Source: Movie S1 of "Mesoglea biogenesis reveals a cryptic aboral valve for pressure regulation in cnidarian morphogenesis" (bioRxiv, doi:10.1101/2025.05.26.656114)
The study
The authors use the sea anemone Nematostella vectensis to study how the mesoglea, the extracellular matrix layer between ectoderm and endoderm, is built during development. They combine knock-in lines, live and fixed imaging, electron microscopy, and genetic, drug and pressure perturbations.

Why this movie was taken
It is part of the basic description of early embryos. Embryos carry an eGFP::ColIV knock-in, so green reports endogenous Collagen IV protein; there is no separate tissue or membrane marker. Part 1 is a confocal time-lapse of several embryos, imaged overnight (20x objective); part 2 is a light-sheet time-lapse of a single embryo (stacks every 5 min, 1 µm steps, 23 °C). Both cover gastrulation. Embryos were unconfined in seawater, so they may shift or turn. The last frame shows green on white. The clock is hh:mm; whether it counts from fertilisation or from the start of recording is not stated, and it may restart between parts. There is a scale bar, but its length is not stated for the movie.

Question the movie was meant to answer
When and where does Collagen IV signal appear in the early embryo, and how does its distribution change over time?

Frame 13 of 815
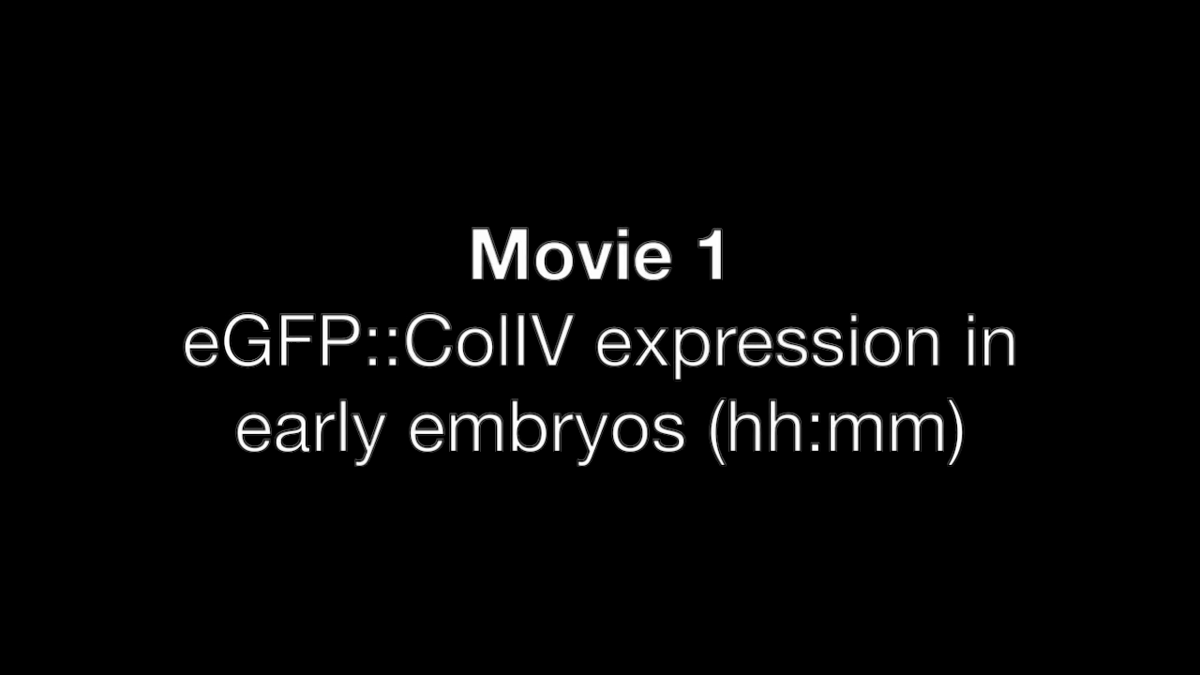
The Nematostella embryo begins as a hollow blastula, a single epithelium around a blastocoel with its basal cell surfaces facing inward. At gastrulation the animal-pole cell plate folds in to form endoderm, which spreads along the inside of the ectoderm until the two layers lie basal side to basal side. The mesoglea is built between them, and its basement-membrane sheets contain Collagen IV. In other animals, cells assemble Collagen IV trimers in the endoplasmic reticulum and secrete them basally, where they crosslink into a network that joins laminin, supports the epithelium and resists stretch. Work on older Nematostella points to the inner layer as a major source of matrix.

The knock-in tags the endogenous protein, so eGFP::ColIV can report both protein still inside cells and deposited matrix; only its location can separate them. Signal will also lag translation slightly while eGFP matures, and yolk autofluorescence could mimic weak early signal. The experiment asks whether Collagen IV appears before, during or after invagination, in which layer, and whether it starts as patches or a continuous sheet.

No embryo is visible yet: this is only the title card, announcing eGFP::ColIV expression in hours and minutes, so it gives no evidence of stage or Collagen IV state.

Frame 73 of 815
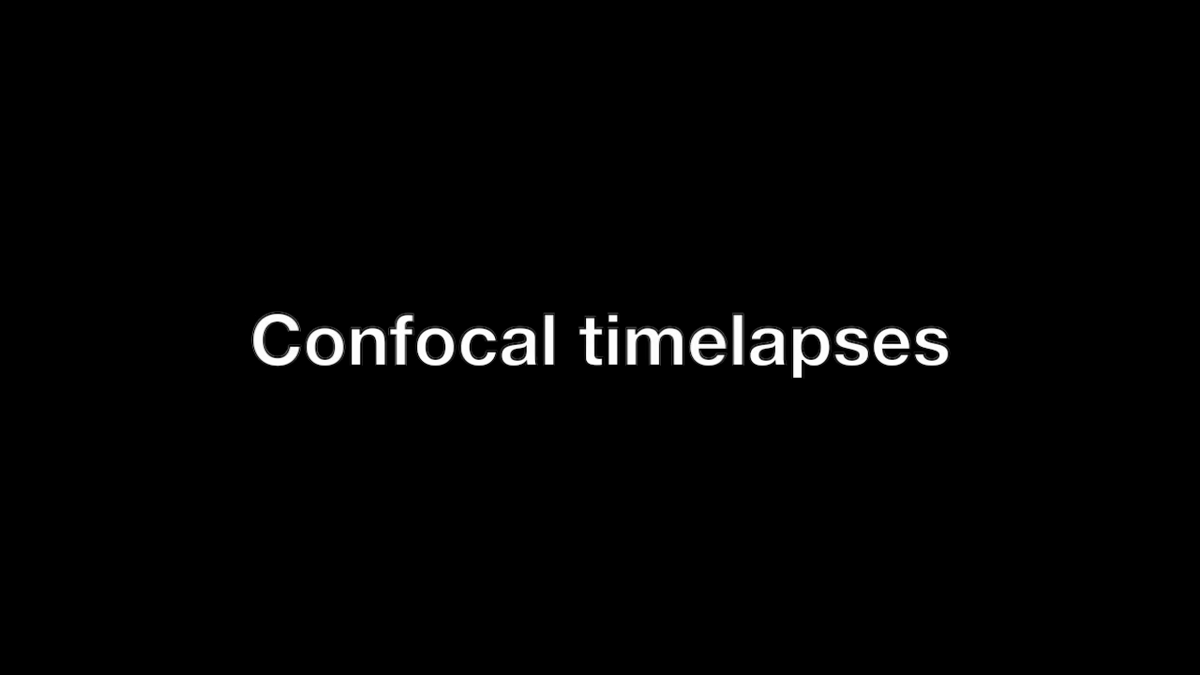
The embryos are still not in view, so the onset of Collagen IV and the stage of gastrulation remain unknown; a second title card only announces the confocal time-lapses of several embryos.

Having several embryos side by side matters for the biology. If Collagen IV production is tied to the developmental programme, each embryo should begin to accumulate eGFP::ColIV at a similar point relative to its own invagination, even if siblings run slightly out of step. Yolk autofluorescence, by contrast, would probably be present from the start and spread through the yolk-rich cytoplasm, without building up at the basal surfaces. Because Collagen IV is the only labelled component, tissue layers will have to be inferred from where the signal lies, and an unconfined embryo that turns could make a local patch seem to appear or vanish.

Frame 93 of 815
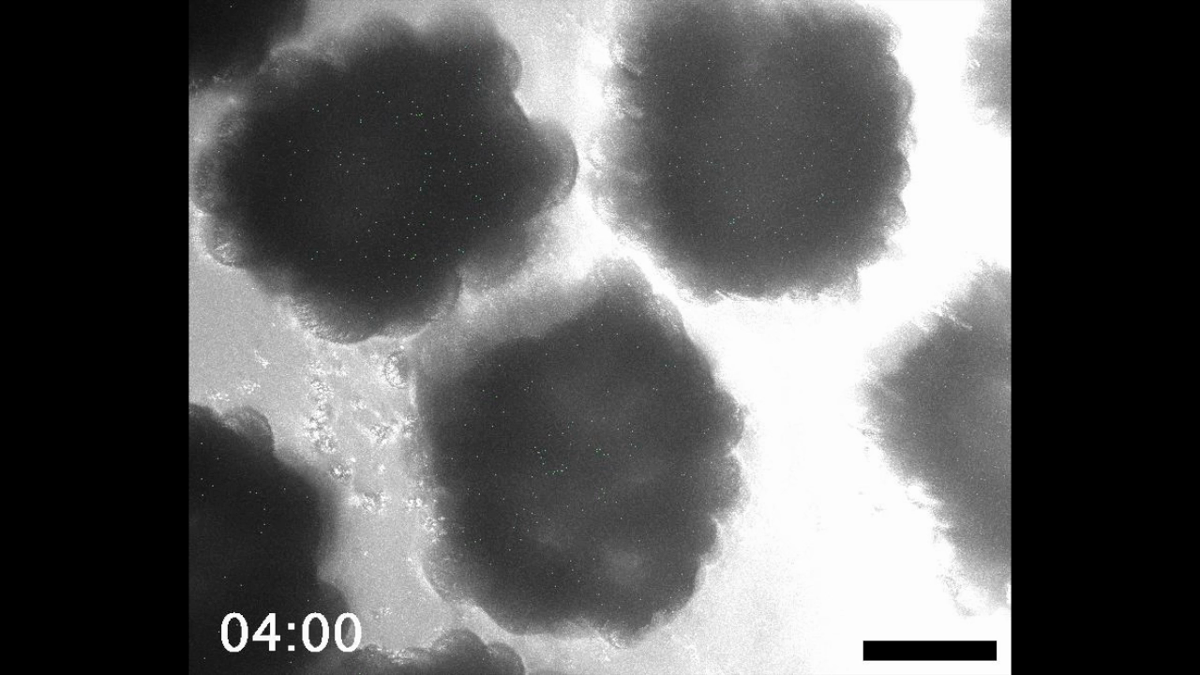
The embryos are still early, probably in cleavage or just forming a blastula, and they show no organised Collagen IV. Their outlines are scalloped by large, rounded surface cells, as expected before blastomeres become small and tightly joined into a smooth epithelium. Lobe size differs between siblings, which could reflect slightly different division cycles or just orientation. The clock opens at 04:00, and this morphology suggests it counts from fertilisation.

The eGFP::ColIV channel holds only isolated specks scattered over the yolk-dark embryos, with no perinuclear pattern, patch or basal line, so they are probably detector noise or faint yolk autofluorescence. A maternal or early zygotic pool too weak to detect in opaque yolk remains possible. Without layers for it to separate, a matrix sheet would not be expected yet. Contrary to my earlier note, transmitted light does show embryo shape, so invagination may be recognised independently of Collagen IV.

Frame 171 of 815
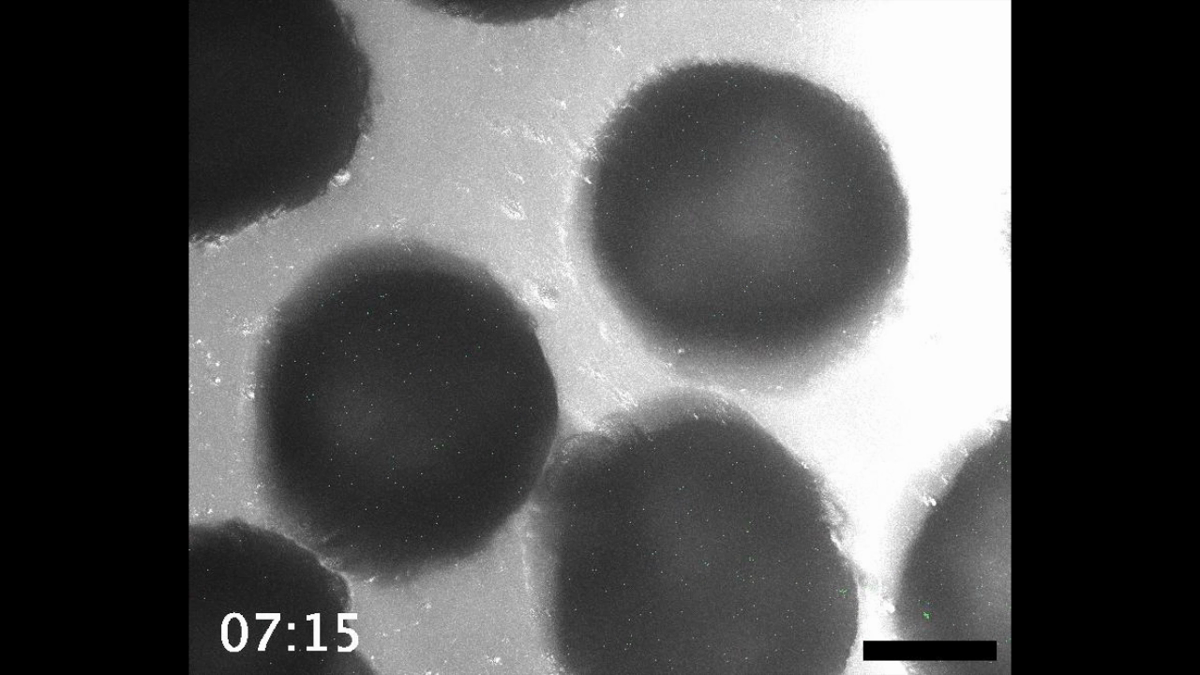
The embryos are turning from loose balls of blastomeres into smooth blastulae. Repeated cleavage makes the surface cells smaller, and tightening junctions probably flatten their outer faces, so the deep lobes shrink to a nearly even contour by 07:15. They do not do this steadily: they pulse. One sibling spreads into a broad, pale, creased form at 04:15, 04:45, 05:30 and more weakly at 06:15, and draws back into a rounder, darker form in between; its projected area drops by about a quarter from 04:15 to 04:30. Another at the edge of the group is pale and spread at 04:30, 05:15 and 06:00–06:15, so siblings are out of phase. Spacings of roughly 30–45 min suggest that the sheet softens and re-tightens with each round of division, but no nuclear marker shows this, turning may contribute, and images 15 min apart cannot fix the period. The paler centres in some embryos probably mark a thin light path through the blastocoel.

Collagen IV still shows no basal line or layer-wide rise, even as the epithelium forms, so smoothing and pulsing do not require a detectable Collagen IV sheet. A small fluorescent cluster near the margin of one embryo recurs from 05:00, but it reaches the outer edge and siblings lack an equivalent, making attached autofluorescent material more likely than secreted matrix. No invagination is visible yet.

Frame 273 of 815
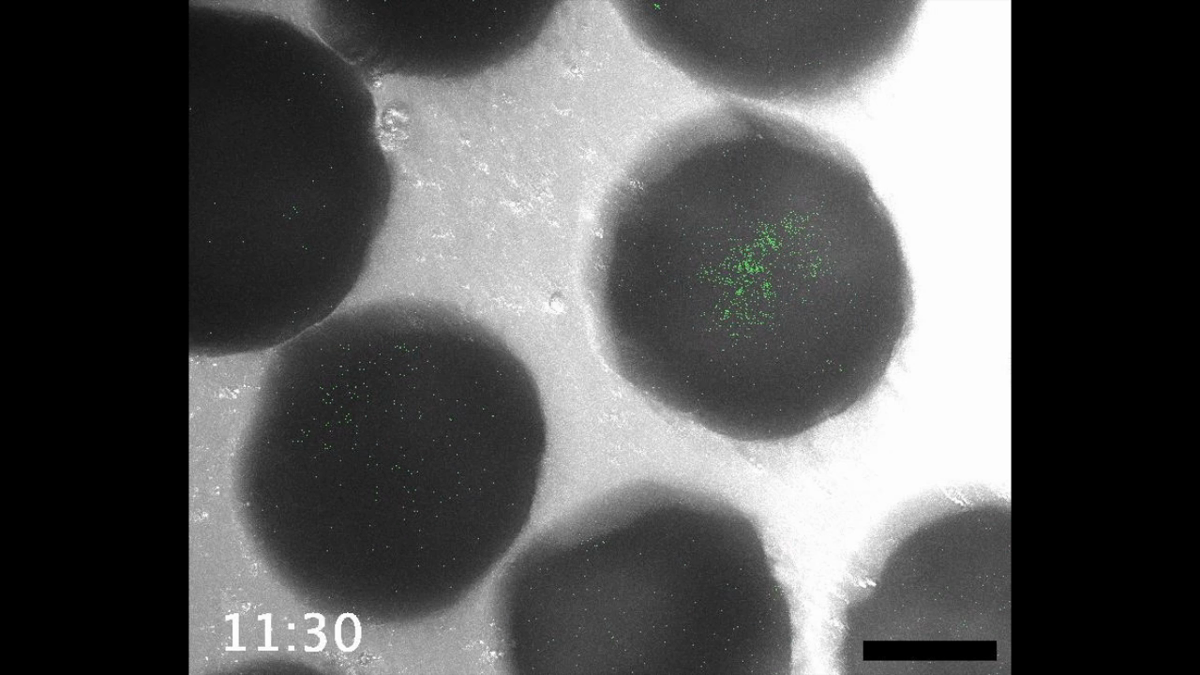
The first embryo has begun accumulating Collagen IV in one region, while it still looks like a blastula. In the most advanced sibling, eGFP::ColIV stays close to the scattered background of earlier hours until 09:45, is slightly enriched centrally at 10:00, is clearly so from 10:30, and forms a loose patch by 10:45; by 11:30 the labelled fraction of that region is roughly seven times that at 10:00, although the patch is still grainy and irregular. A neighbour shows a fainter cluster at 11:30, again suggesting that siblings run out of step. A local rise from almost nothing argues against yolk autofluorescence and for new protein, with translation probably starting somewhat earlier because eGFP must mature.

The signal could lie within a group of cells, perhaps the future endodermal plate seen face-on, or on basal surfaces around the blastocoel; this view cannot separate them. Such a territory already exists in principle: in other Nematostella work the animal-pole cells that form the inner layer are specified by about 6 h after fertilisation (PMC12381260). Sparse signal may make the patch look more broken than it is. No clear invagination is visible; one sibling's flattened side could be turning or reshaping. Collagen IV therefore seems to appear before overt infolding.

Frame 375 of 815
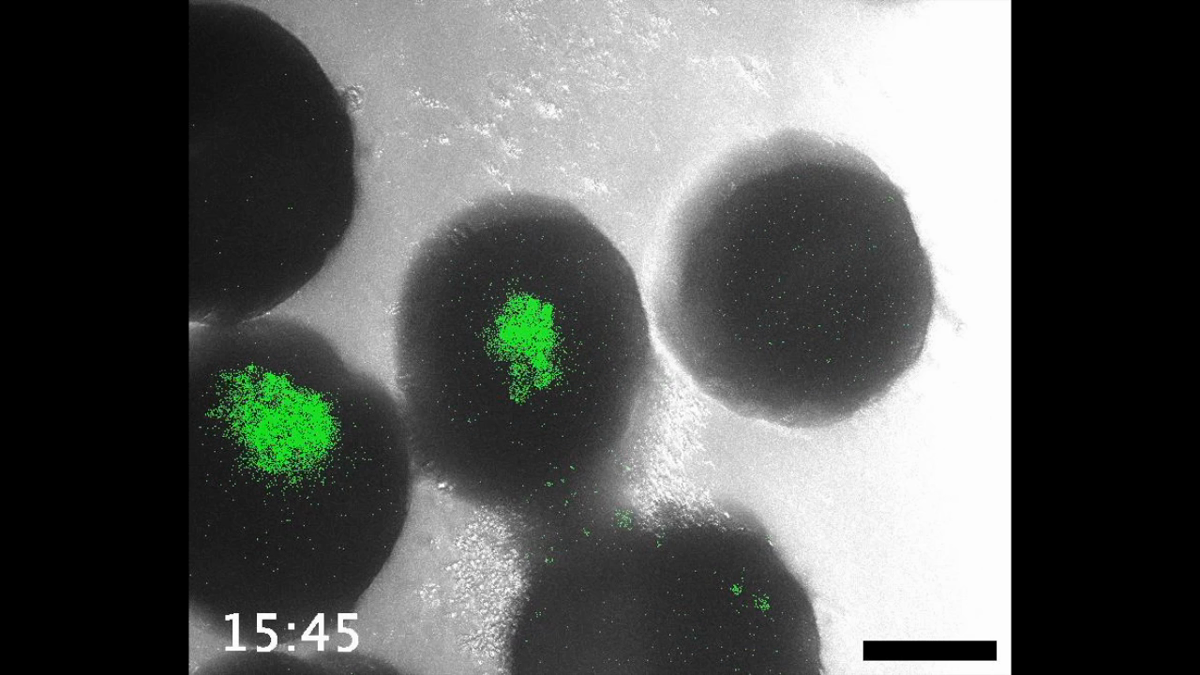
Collagen IV production is now rising strongly, and still in one restricted domain per embryo, which suggests one cell territory rather than the whole epithelium. In the lagging sibling noted earlier, eGFP::ColIV builds from a faint cluster at 12:00 to a rounded field by 14:15. The field stops widening at about 15:00 but keeps getting brighter and more filled until 15:45, so the same territory goes on accumulating protein after its extent is set. Another embryo, which drifts in beside it, starts with an elongated, broken patch that fills in by 15:00 and then shortens slightly. That could reflect cells filling in and drawing together, but rotation could also change the patch's projection.

The first embryo to light up keeps brightening until 13:00, then its patch fades sharply by 13:15 and is gone by 13:45 while siblings brighten. That is too fast for shutdown alone, since eGFP-tagged protein already made would persist; the embryo probably turned or shifted so that opaque yolk hid the domain. Embryos that look negative may therefore be facing away.

The domain could be the future endodermal plate, but no infolding or continuous basal sheet is visible, so intracellular and secreted protein remain inseparable.

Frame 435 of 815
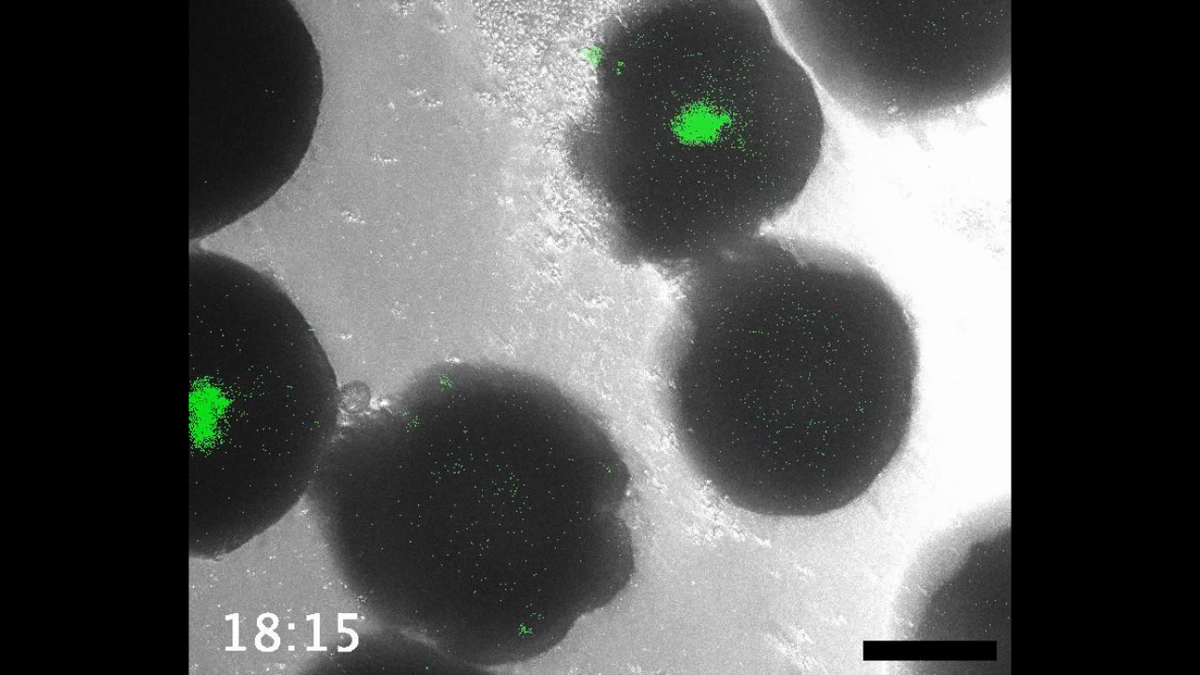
The visible Collagen IV territory first fills in and then shrinks, which would fit a cell plate drawing together and sinking at the start of gastrulation. In the edge embryo, eGFP::ColIV turns from a grainy field at 15:45 into a bright, nearly solid one that is widest at 17:00; it then loses about 60% of its visible area by 18:00, before part of the embryo leaves the view at 18:15. The other patch shortens by 16:30 and is less than half its 15:45 area by 18:00, without becoming clearly brighter or more solid.

In other Nematostella work, apical constriction at the future blastopore precedes buckling of the wall (PMC3035026) and would pack the producing cells together. Packing alone should brighten a shrinking patch, so the second embryo points rather to part of the domain passing out of view, by sinking beneath opaque yolk or by turning. It also shifts abruptly between 16:30 and 16:45, when its outline is small and ragged and its patch briefly looks longer again; it is probably the same embryo, but its shape is unreliable.

From 15:45 loose granular material gathers between embryos, and this embryo and a neighbour become ragged, so some may be shedding cells or deteriorating. The small fluorescent clusters there keep changing place, supporting adhering material. A sibling shows a marginal notch by 18:00, but without an associated Collagen IV domain it cannot be called a blastopore. Invagination and a basal sheet remain unresolved.

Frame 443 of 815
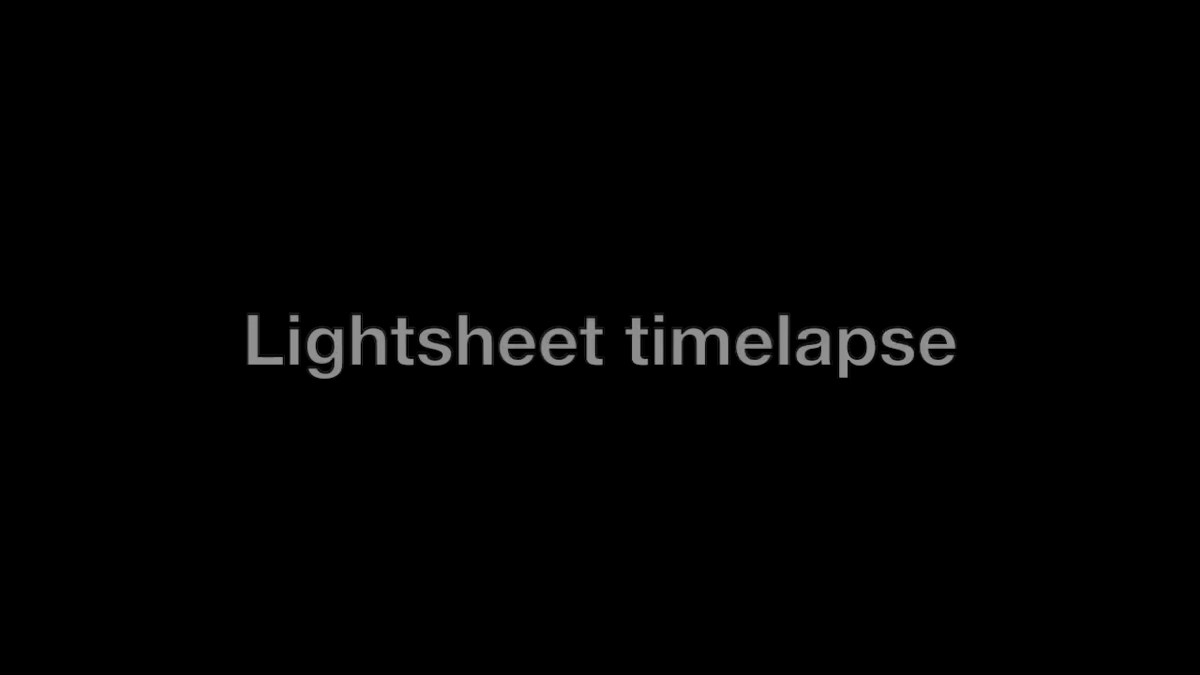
The embryos do not advance here: the confocal series ends at 18:15, and this title card introduces the light-sheet embryo. At that point Collagen IV forms one compact domain in each of the two embryos that show it clearly, with no signal lining the rest of the epithelium. Onset in a restricted territory is therefore fairly well supported, but its tissue identity and the fate of the protein are not.

The new view could settle both if it looks into the embryo from the side. If the producers are the endodermal plate, the Collagen IV domain should sink inward at one pole and then extend beneath the ectoderm as the plate spreads. Protein still inside those cells should fill cell-shaped or perinuclear regions, whereas secreted matrix should draw a thin line along the basal surfaces. A line reaching ectoderm that shows no internal signal would suggest supply from the inner layer. With one embryo and a clock that may restart, timing should be read against its own shape.

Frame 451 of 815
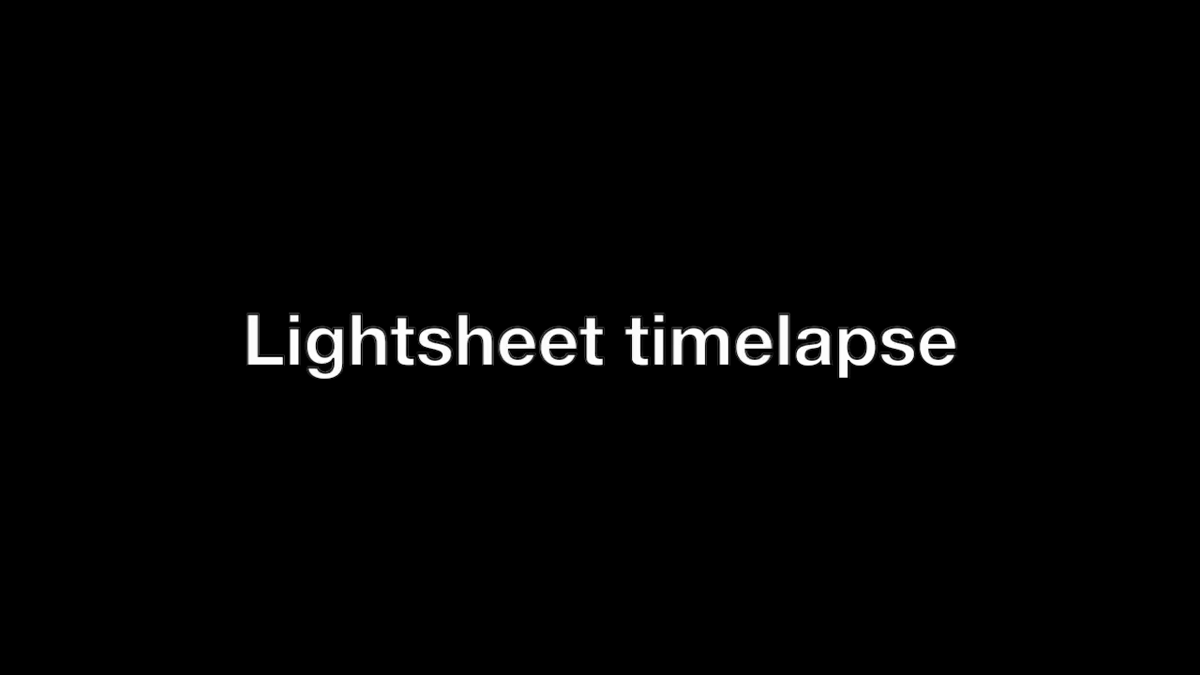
The embryo is still out of view behind the light-sheet title card, so nothing new is learned about the Collagen IV-producing territory, its tissue identity or whether any protein has been secreted.

One point matters for reading what follows. Collagen IV can be followed only once it has accumulated, so if the embryo already carries signal when the recording opens, it can inform how the domain moves and spreads but not when production began; for onset, the confocal siblings remain the evidence. If it opens without signal, a second restricted onset would strengthen the case that a defined cell territory starts production, since optical sectioning should be less easily misled by an embryo's orientation, although yolk will probably still weaken signal from deep cells.

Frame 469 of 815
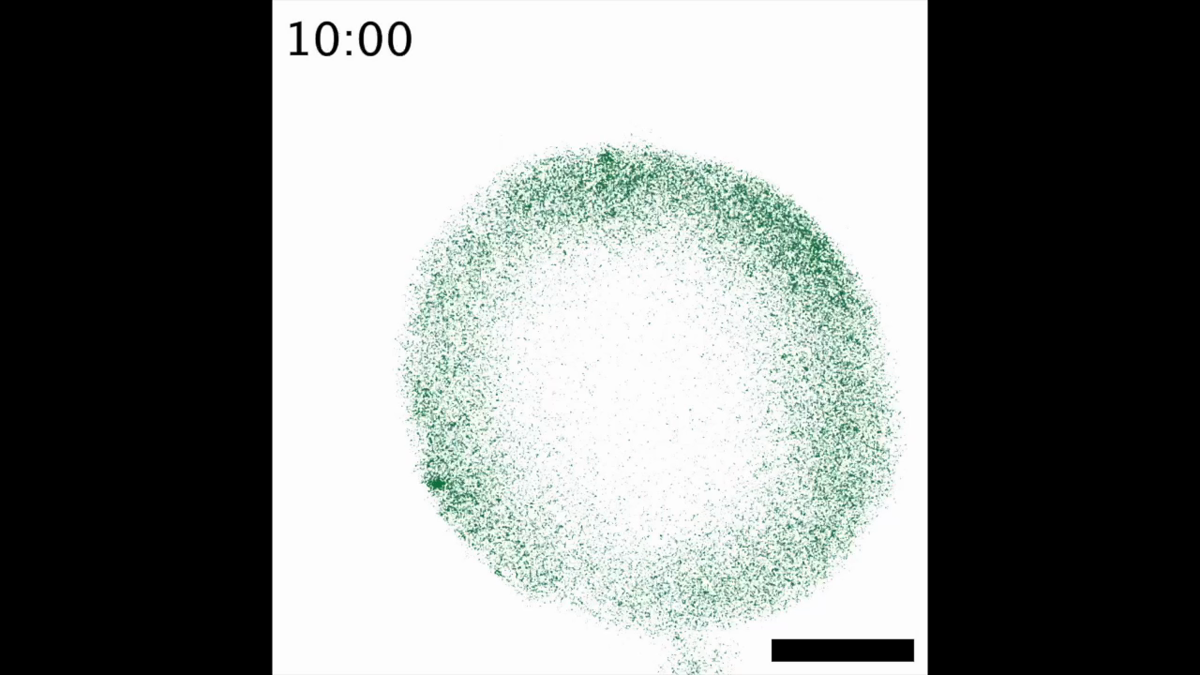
The light-sheet embryo is probably still a blastula, with a thick, rounded epithelial wall around a signal-poor centre that is likely the blastocoel, although loss of light through deep yolk could exaggerate the hollow. No part of the wall has folded inward. The clock opens at 10:00, when the most advanced confocal sibling was only slightly enriched, so it probably counts developmental hours too.

Weak, grainy signal runs through the whole wall, unlike the single domain in the siblings. It fades gradually inward and forms no line at the inner, basal edge, so it does not look like a deposited Collagen IV sheet. Yolk autofluorescence, made visible by a high display gain, is the likeliest source; low-level intracellular Collagen IV throughout the epithelium cannot be excluded. One arc is denser towards its outer side, which could be an early producing territory or simply uneven illumination; only a local rise over time would favour production. The compact spot at the outer margin may be adhering material.

